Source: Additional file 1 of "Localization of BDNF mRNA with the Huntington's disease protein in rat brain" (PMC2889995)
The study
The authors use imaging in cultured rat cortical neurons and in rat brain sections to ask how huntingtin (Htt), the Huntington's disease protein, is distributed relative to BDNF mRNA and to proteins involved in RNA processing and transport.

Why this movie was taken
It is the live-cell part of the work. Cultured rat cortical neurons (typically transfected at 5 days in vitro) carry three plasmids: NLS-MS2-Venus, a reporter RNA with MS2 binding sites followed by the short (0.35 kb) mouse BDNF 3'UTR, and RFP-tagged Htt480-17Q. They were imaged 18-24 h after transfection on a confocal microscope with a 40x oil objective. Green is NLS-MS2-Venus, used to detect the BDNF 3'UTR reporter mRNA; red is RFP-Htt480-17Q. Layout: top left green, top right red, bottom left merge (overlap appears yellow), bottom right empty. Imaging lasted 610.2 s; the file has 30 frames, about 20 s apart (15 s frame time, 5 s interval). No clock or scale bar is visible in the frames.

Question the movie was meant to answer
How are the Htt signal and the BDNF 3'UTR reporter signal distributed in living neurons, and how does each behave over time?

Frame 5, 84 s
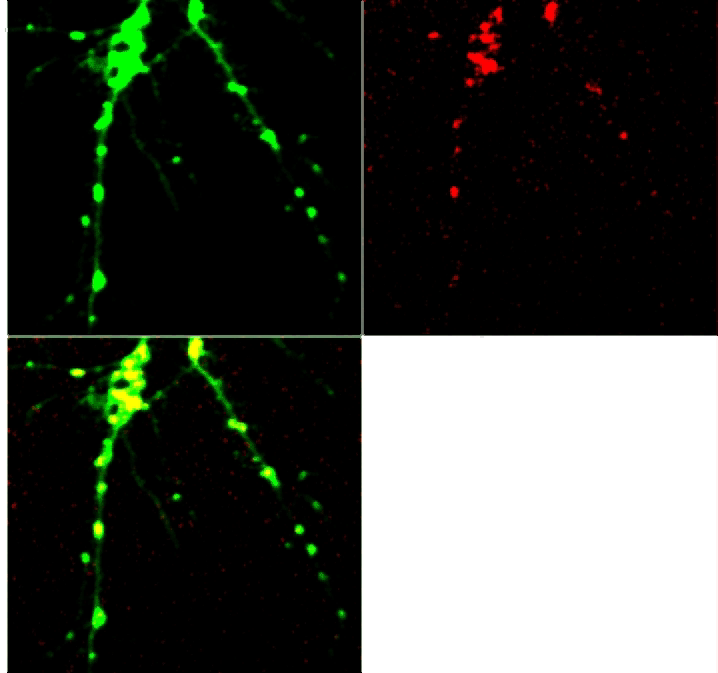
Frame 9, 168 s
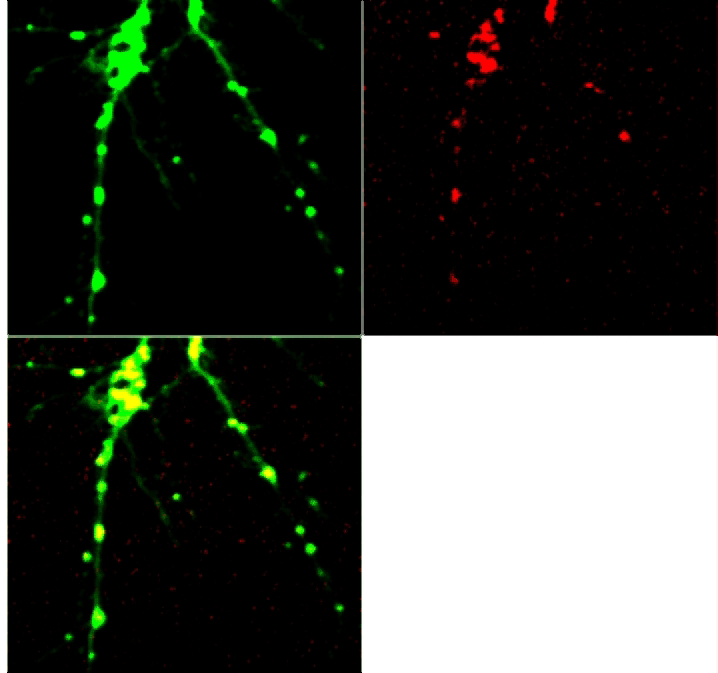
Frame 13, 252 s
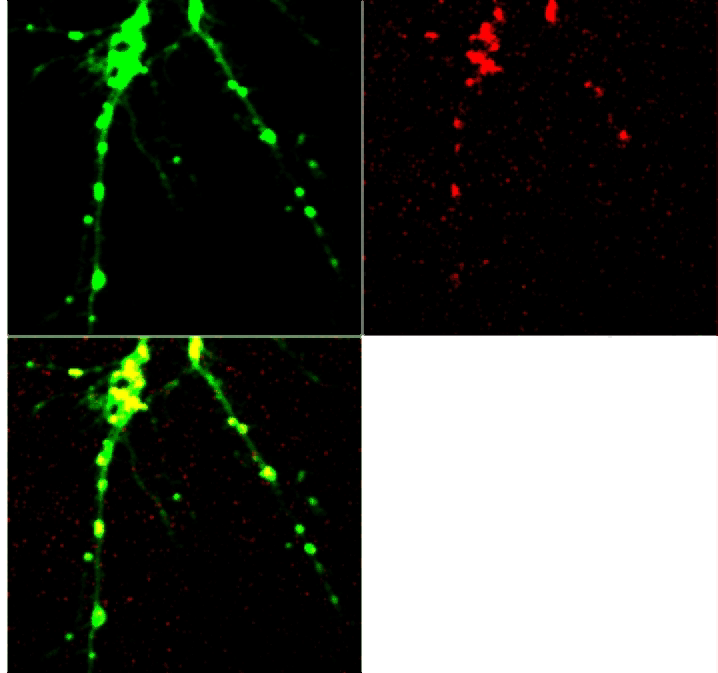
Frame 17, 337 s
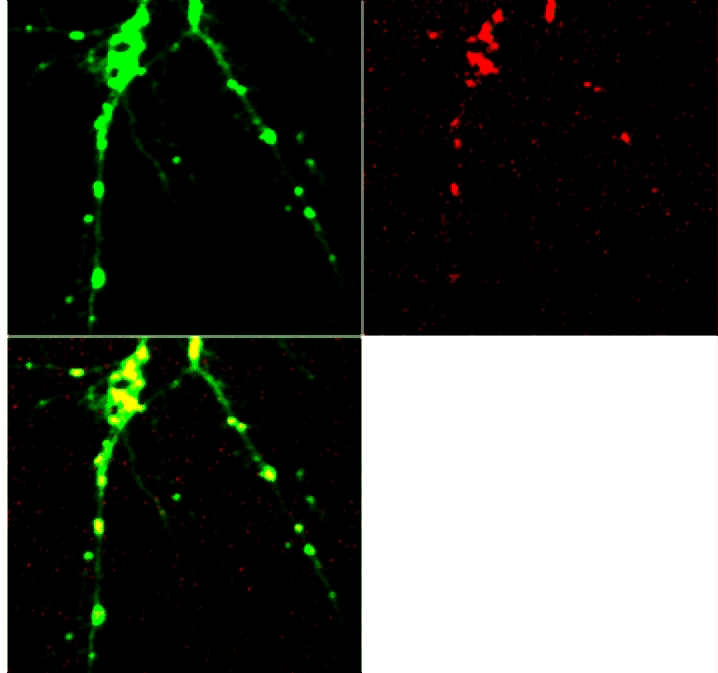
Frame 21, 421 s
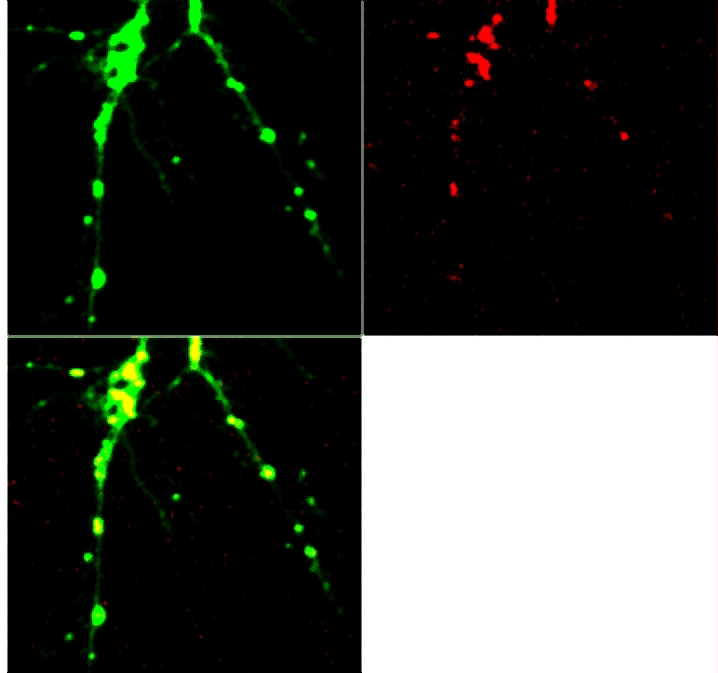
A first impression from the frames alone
Neighbouring swellings join at four sites and none is seen to split: one-way coarsening of a beaded neurite. In the frames, a bead joins the second process's distal large focus (from about 42 s, drawn in by 252 s), a mixed focus joins the first process's proximal Venus mass (by about 316 s), a creeping focus is taken in by the bright focus of the thin branch (463-484 s), and the two lobes of the second process's proximal large focus close into one body (505-526 s). Those lobes part temporarily around 210-337 s, but no joined body splits for good. In other systems, beaded neurites can arise when membrane tension and the cytoskeleton fall out of balance, and neighbouring beads can merge. Inference: part of what looks like RNA-granule and Htt movement may be slow mechanical coarsening of the neurite that carries both molecules passively, possibly in a stressed or light-exposed cell. This would offer a non-transport explanation for the shared movement.

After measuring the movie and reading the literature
Neurite beads slowly join, but not one-way
In one nerve cell filmed for ten minutes, bright bodies on two branches clearly joined at three of four named places, but one lobe pinched off to the end of the film and one joined mass kept two separate huntingtin spots, so the joining is not shown to be one-way, and whether the branch itself was changing shape is untested.

The tests that would settle the cause, a membrane or filler marker and controls for plasmids and light, are absent from this recording. It is also one neuron in the only live movie. What follows is limited to that.

The first reader saw neighbouring bodies join at four sites with no lasting split, and inferred mechanical coarsening of a beaded neurite. The field does not drift. Three of the four joins are clear. In the thin branch a faint bead creeps in while its bright neighbour moves outward, and they become one between frames 21 and 24. On the first process a focus meets the proximal mass at frames 13-17. On the second, two lobes part at frames 11-13, rejoin and round up. The fourth is only a tail absorbed into its focus.

The one-way claim did not survive. The upper lobe of the first-process mass separates from frame 24-28, depending on threshold, and stays apart. Automated merges and splits are similar at every threshold. Three joins and one lasting split cannot show a direction. One join is also incomplete: its two Htt cores stay 11-13 px apart to the end, while clipped green makes them look fused.

Are these swellings? Two large bodies are wider than the shaft, 10-14 against 4-8 px at half maximum, though clipping inflates them. Small unclipped beads are 4.5-7.7 px, no wider than the measured shaft. So swelling is supported for the large bodies only. Htt and Venus move together tightly in one of four bodies tested, which passive carriage and true transport both predict.

I put slow remodelling of a beaded neurite at about 50%, aggregates joining inside a steady neurite at 30%, and retrograde transport as the main cause at 15%. The transport reading has support: the first-process focus ends 11-12 px nearer the soma. But it first goes 5 px outward and returns, and speeds are low. Tension, stress and light are untested.

The paper describes only co-trafficking toward the soma. Fig. 2b shows the first-process join and the detached lobe without comment, and probably starts mid-movie. Fig. 1d shows rows of bodies in fixed neurons without the Htt plasmid.

Moving and reversible pearls are known in zebrafish axons with a membrane marker, and reversible stress-induced varicosities in cultured neurons. What remains is a small added case, and a caution about one published trafficking example.

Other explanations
(a) Large over-expression aggregates or condensates of MS2-Venus/Htt joining inside a neurite of steady calibre, about 30%. For: rounding after joining; small beads no wider than the shaft; MCP-only spots occur in neurons, all confined at 22-24 h (PMC10914971). Against: a branch tip draws in with its beads; two Htt cores stay apart in one Venus outline.
(b) Active retrograde co-transport, the authors' reading, about 15%. For: P1 focus moves 11-12 px toward the soma with both colours locked; several other bodies also drift inward by 3-5 px. Against: the P1 focus first moves 5 px outward and returns (frames 6-12); the bright thin-branch bead moves outward; very slow.
(c) Clipping and blur making neighbours look joined, about 5% as the main cause; serious for sites 2 and 4. Against: site 1 includes unclipped beads and site 3 red becomes one peak.
(d) Drift, focus or splicing, under 1% as the whole cause; fading of the third bead could be partly defocus.

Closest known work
Nearest: PMC12114523 (opened). Zebrafish touch-sensory axons with a membrane marker show travelling pearls, pearls that inflate and deflate, and constrictions over minutes. Same: mobile, reversible local bodies. Differs: proven calibre, in vivo axons, no joining counted in the passages read. Left as new here: three clear joins and one lasting parting in one cultured neuron with RNA/Htt reporters, without proof of calibre.
PMC7886671 (opened in passages): mechanical stress induces varicosities rapidly and partly reversibly in cultured neurons, preferentially in axons; dendrites only under excitotoxicity or nocodazole. No joining in passages read.
PMC11706780 (opened in passages): axon nanopearls, stable, no movement or coalescence seen; far smaller.
PMC10914971 (opened in passages): BDNF mRNA/MS2 imaging; MCP-only aggregates as a caution.
PMC6639396 and PMC6131297, opened in passages: MS2 granule transport, and axon diameter review; no matching result found.
Osmotic and microtubule-loss beading work recalled from memory was not found: a lead only.

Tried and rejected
One-way joining: merge/split counts at six thresholds give no excess of merges. Htt-Venus locking as proof of passive carriage: only 1 of 4 bodies is tight, and it fits transport too. Width test: favours swelling for two large clipped bodies, not for small unclipped beads. Summed green as a mass balance: unusable because cores are clipped. Drift, repeated frames: rejected. Merging and splitting of RNA particles in dendrites: one search, no direct match opened.

